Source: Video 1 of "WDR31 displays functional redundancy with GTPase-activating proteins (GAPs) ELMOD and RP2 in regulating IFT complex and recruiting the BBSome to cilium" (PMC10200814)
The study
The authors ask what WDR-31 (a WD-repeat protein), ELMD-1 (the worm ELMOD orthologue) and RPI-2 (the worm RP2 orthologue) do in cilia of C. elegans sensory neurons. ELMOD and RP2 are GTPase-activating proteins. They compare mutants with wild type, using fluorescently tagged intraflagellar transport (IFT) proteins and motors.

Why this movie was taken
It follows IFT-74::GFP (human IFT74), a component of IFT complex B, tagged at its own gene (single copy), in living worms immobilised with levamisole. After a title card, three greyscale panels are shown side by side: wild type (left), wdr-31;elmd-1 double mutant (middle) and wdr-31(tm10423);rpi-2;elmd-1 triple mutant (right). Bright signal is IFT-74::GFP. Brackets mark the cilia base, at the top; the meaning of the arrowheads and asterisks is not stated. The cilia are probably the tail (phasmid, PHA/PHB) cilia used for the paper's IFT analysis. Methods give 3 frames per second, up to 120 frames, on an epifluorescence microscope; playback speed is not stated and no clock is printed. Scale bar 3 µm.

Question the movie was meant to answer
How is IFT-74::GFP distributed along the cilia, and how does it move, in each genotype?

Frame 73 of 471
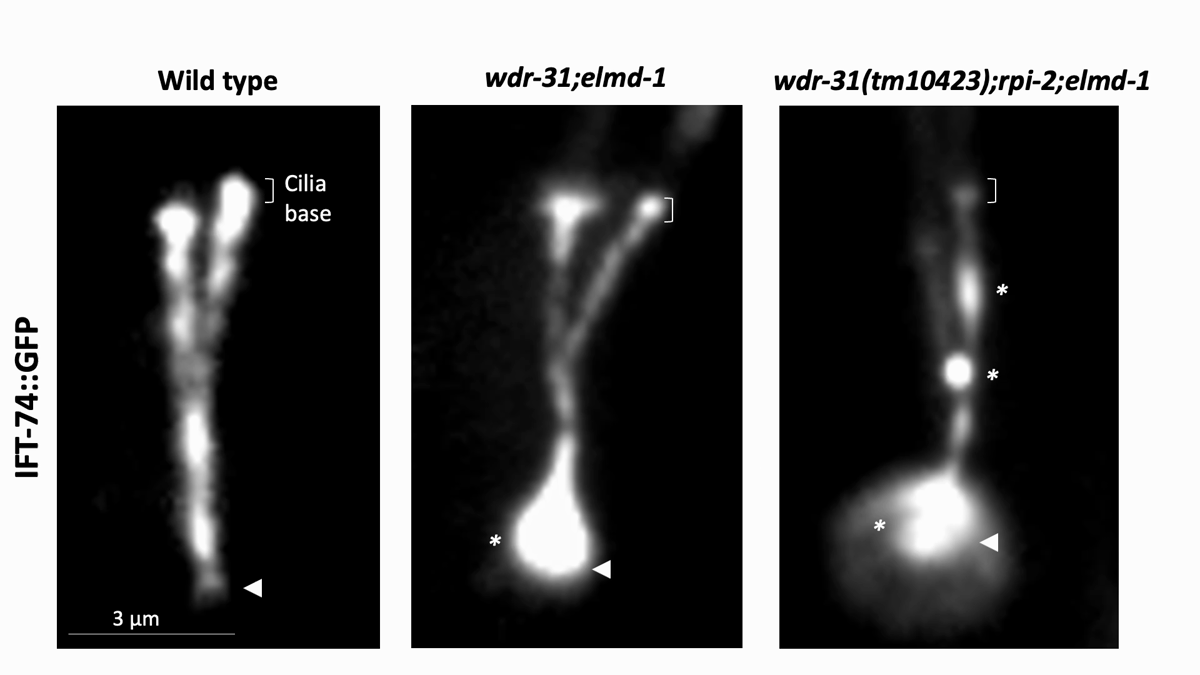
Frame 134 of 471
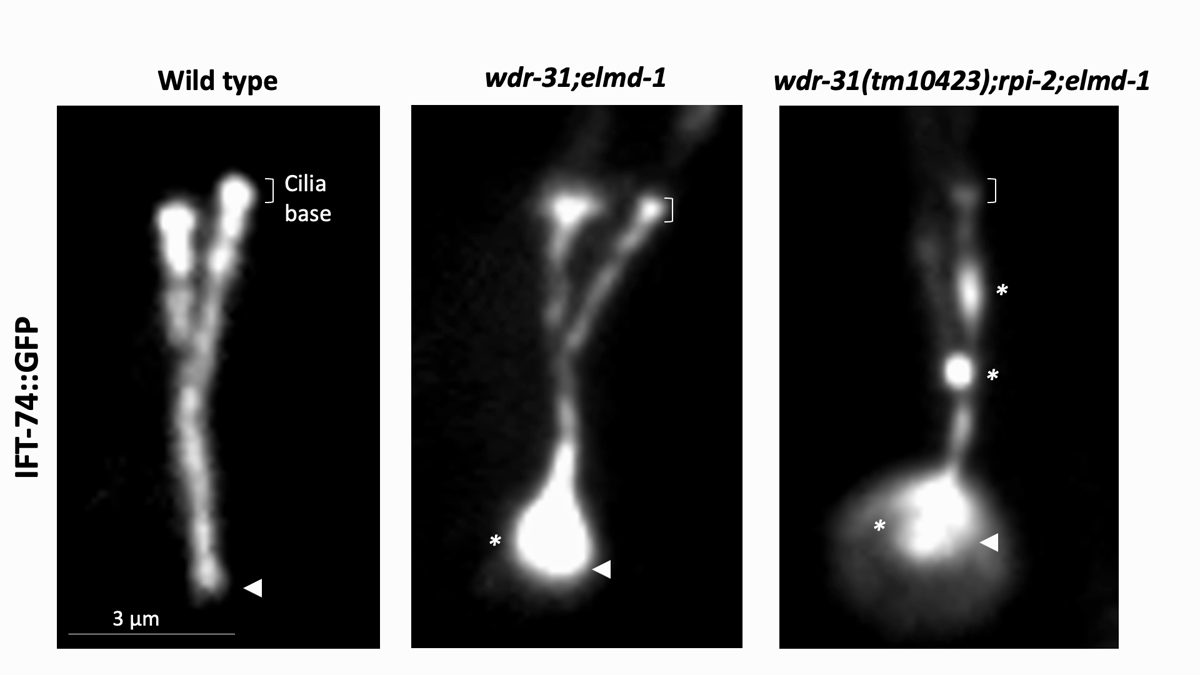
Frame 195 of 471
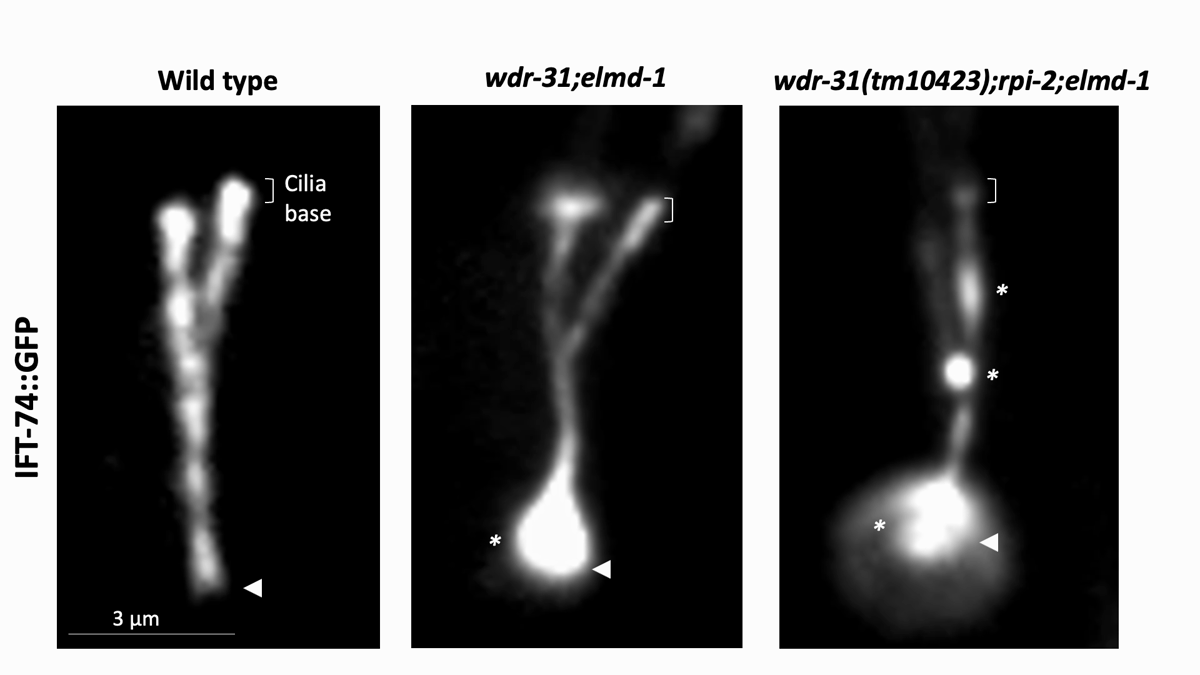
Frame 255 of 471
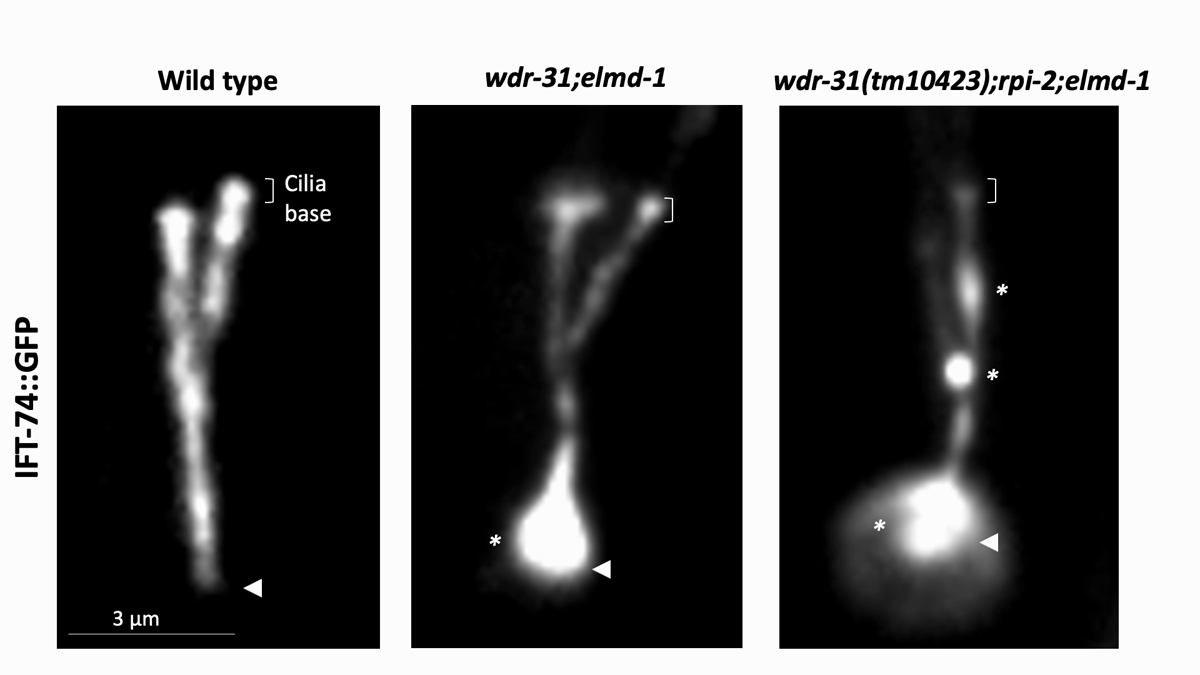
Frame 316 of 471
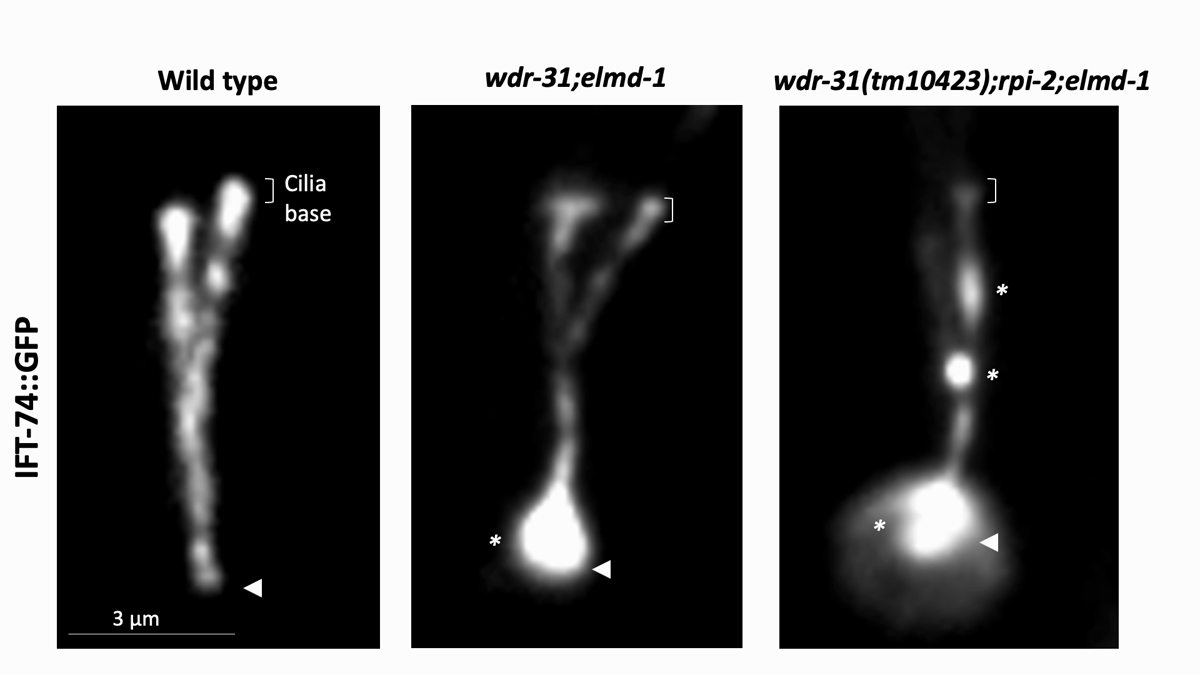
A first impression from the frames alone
Both mutants hold complex B at about the same distance from the base, near where the two cilia meet. Seen: the round triple-mutant clump sits about 3.2 µm from the base, where a faint neighbouring cilium appears to converge. In the double mutant a bead re-forms roughly 3.3-3.7 µm from the base (for example frames 253-293 and 352-360), just past its convergence. Established: in these cilia kinesin-II leaves trains to OSM-3 near the end of the doublet middle segment, commonly about 4 µm out, so the site is close to that boundary. Inference: a shared weak point may exist, either the motor handover or doublet-to-singlet boundary, or a narrow glial channel squeezing the two cilia. The triple mutant could be a severe form of the brief queueing seen in the double mutant. Overlap of two cilia would also raise brightness here, although simple overlap does not explain a saturated spot.

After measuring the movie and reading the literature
Mutant cilia clump transport proteins partway along
In three of three movies of worms lacking three cilium proteins, transport material sat in a fixed clump near where the two tail cilia join, as the paper's own drawing shows, but the fainter bead in the milder mutant resembles a faint band also seen in a normal worm.

The two tail cilia run separately from the base and then share one shaft. The first reader proposed that both mutants hold complex B at the same point near this junction. The decisive test, labelling the deposit together with the doublet end or kinesin-II, cannot be run on these movies, and the wild-type control went against the double-mutant half of the claim.

For the triple mutant the observation holds. A round, display-saturated clump sits 3.18 µm from the base and moves by less than 0.04 µm (SD) over 66 source frames. It is over three times brighter than the shaft on either side, so two overlapping dim cilia cannot explain it. A faint second cilium meets the bright one at the clump. The same cilium has further fixed maxima at 1.72 and 4.11 µm, so matching one of three to a position in another animal is weak evidence.

For the double mutant the bead is real, at 3.5-3.9 µm depending on the cilium followed. It is a continuous weak band crossed by moving trains. Summed across both cilia it (3061) is no brighter than the two arms together (about 3260-3830), although it follows a dip. Wild type has its own band at 3.5-4 µm here and near 4.1 µm with OSM-6. Contrast is higher in the double (1.65 against 1.2), so a mild excess remains possible.

Across movies, a fixed clump at or just past the junction appears in 3 of 3 triple IFT-B/OSM-3 panels, at 3.2-5.2 µm, but in only 1 of 3 double panels (OSM-3, 4.0-4.7 µm); the double's OSM-6 deposit is near 6.8 µm. IFT-140 shows none in 2 triple panels, and dynein deposits lie mostly nearer the base. In Fig 5 stills, 1 of 3 triple panels (IFT-74) has the junction clump; OSM-3 and OSM-6 show only tip deposits. The site is favoured at most, not exclusive.

Kinesin-II and OSM-3 are analysed on either side of about 3.5-4 µm in wild-type phasmid cilia, and KAP-1 in the triple ends near the junction. That match is inference; channel squeezing or the tip of a shorter neighbour would look alike.

The paper already shows the clump in Fig 5C, draws it at the middle/distal border in Fig 5H and writes 'tips and/or middle of cilia'. It does not compare positions between genotypes. The clump is known from the source; the shared stall point is an untested idea that this movie's double mutant does not establish.

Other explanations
1) One shared weak point, the double being the mild form. For: V4 OSM-3 has a fixed saturated clump just past the junction in both double and triple; V1 double contrast is 1.65 against 1.2 in wild type. Against: a saturated double clump there in only 1 of 3 movies; the V1 double bead is no brighter than the two arms combined and has a wild-type counterpart; V2 double deposit at 6.8 µm. About 0.25. 
2) Narrow channel squeezing the pair. For: clumps track the junction (at the merge in V1 and V4 triple, 0.6-1.2 µm past it in V2 triple). Against: clumps also form where cilia are separate (1.72 µm in V1; V3). Not separable from the handover, as junction and middle-segment end nearly coincide. About 0.25.
3) Deposits scattered along the shaft. For: three maxima in one cilium, 3.2-5.2 µm spread, no junction clump in Fig 5B or 5D triple stills. Against: present in 3 of 3 triple movie panels. About 0.3.
4) Tip bulb of a shorter second cilium seen in projection. For: the dim neighbour ends at the clump. Against: the neighbour is dim while its supposed tip would be saturated. About 0.15; one label cannot exclude it. 
5) Pure overlap or saturation: rejected for the V1 triple (more than 3-fold); plausible for much of the double bead.
These overlap (1 and 2 could both hold), so they need not sum to one.

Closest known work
PMC10200814 (source, opened): draws the same clump at the MS/DS border (Fig 5H) and shows it (5C). Left over: comparing its position between genotypes, and a possible stall at handover, which is untested. PMC5331336 (opened), nearest independent paper: wild-type phasmid cilia, kinesin-II analysed at 0-3.5 µm, OSM-3 at 4-7.5 µm; IFT-dynein turns around at all locations without a hotspot; same location scale, no mutant deposits in passages read. PMC5145144 (opened): IFT speeds by segment in phasmid cilia and B-tubule seam breaks in the distal middle segment of amphid axonemes; no IFT-B deposit there in passages read. PMC8492061 (opened): unbalanced IFT gives local accumulation of ciliary proteins, at tip or base according to mutant; no junction clump in passages read. PMC12158429 (abstract opening only): OSM-3 regulation; not compared. Searches returned no paper on IFT-B deposits at the doublet end, in openly licensed text only.

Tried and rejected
Frame repetition: about 6-fold display of each source frame; no long-range repeats. Drift: triple clump SD under 0.04 µm. Overlap test by row-summed signal: the double bead does not exceed the two arms combined. Wild-type control with the same measurement finds a similar band. The same profile measurement clearly detects the triple clumps (positive control). Not done: tracking of train pauses at the bead, any two-colour test, statistics over animals (one panel per genotype per movie). Playback timing is assumed at 3 fps.

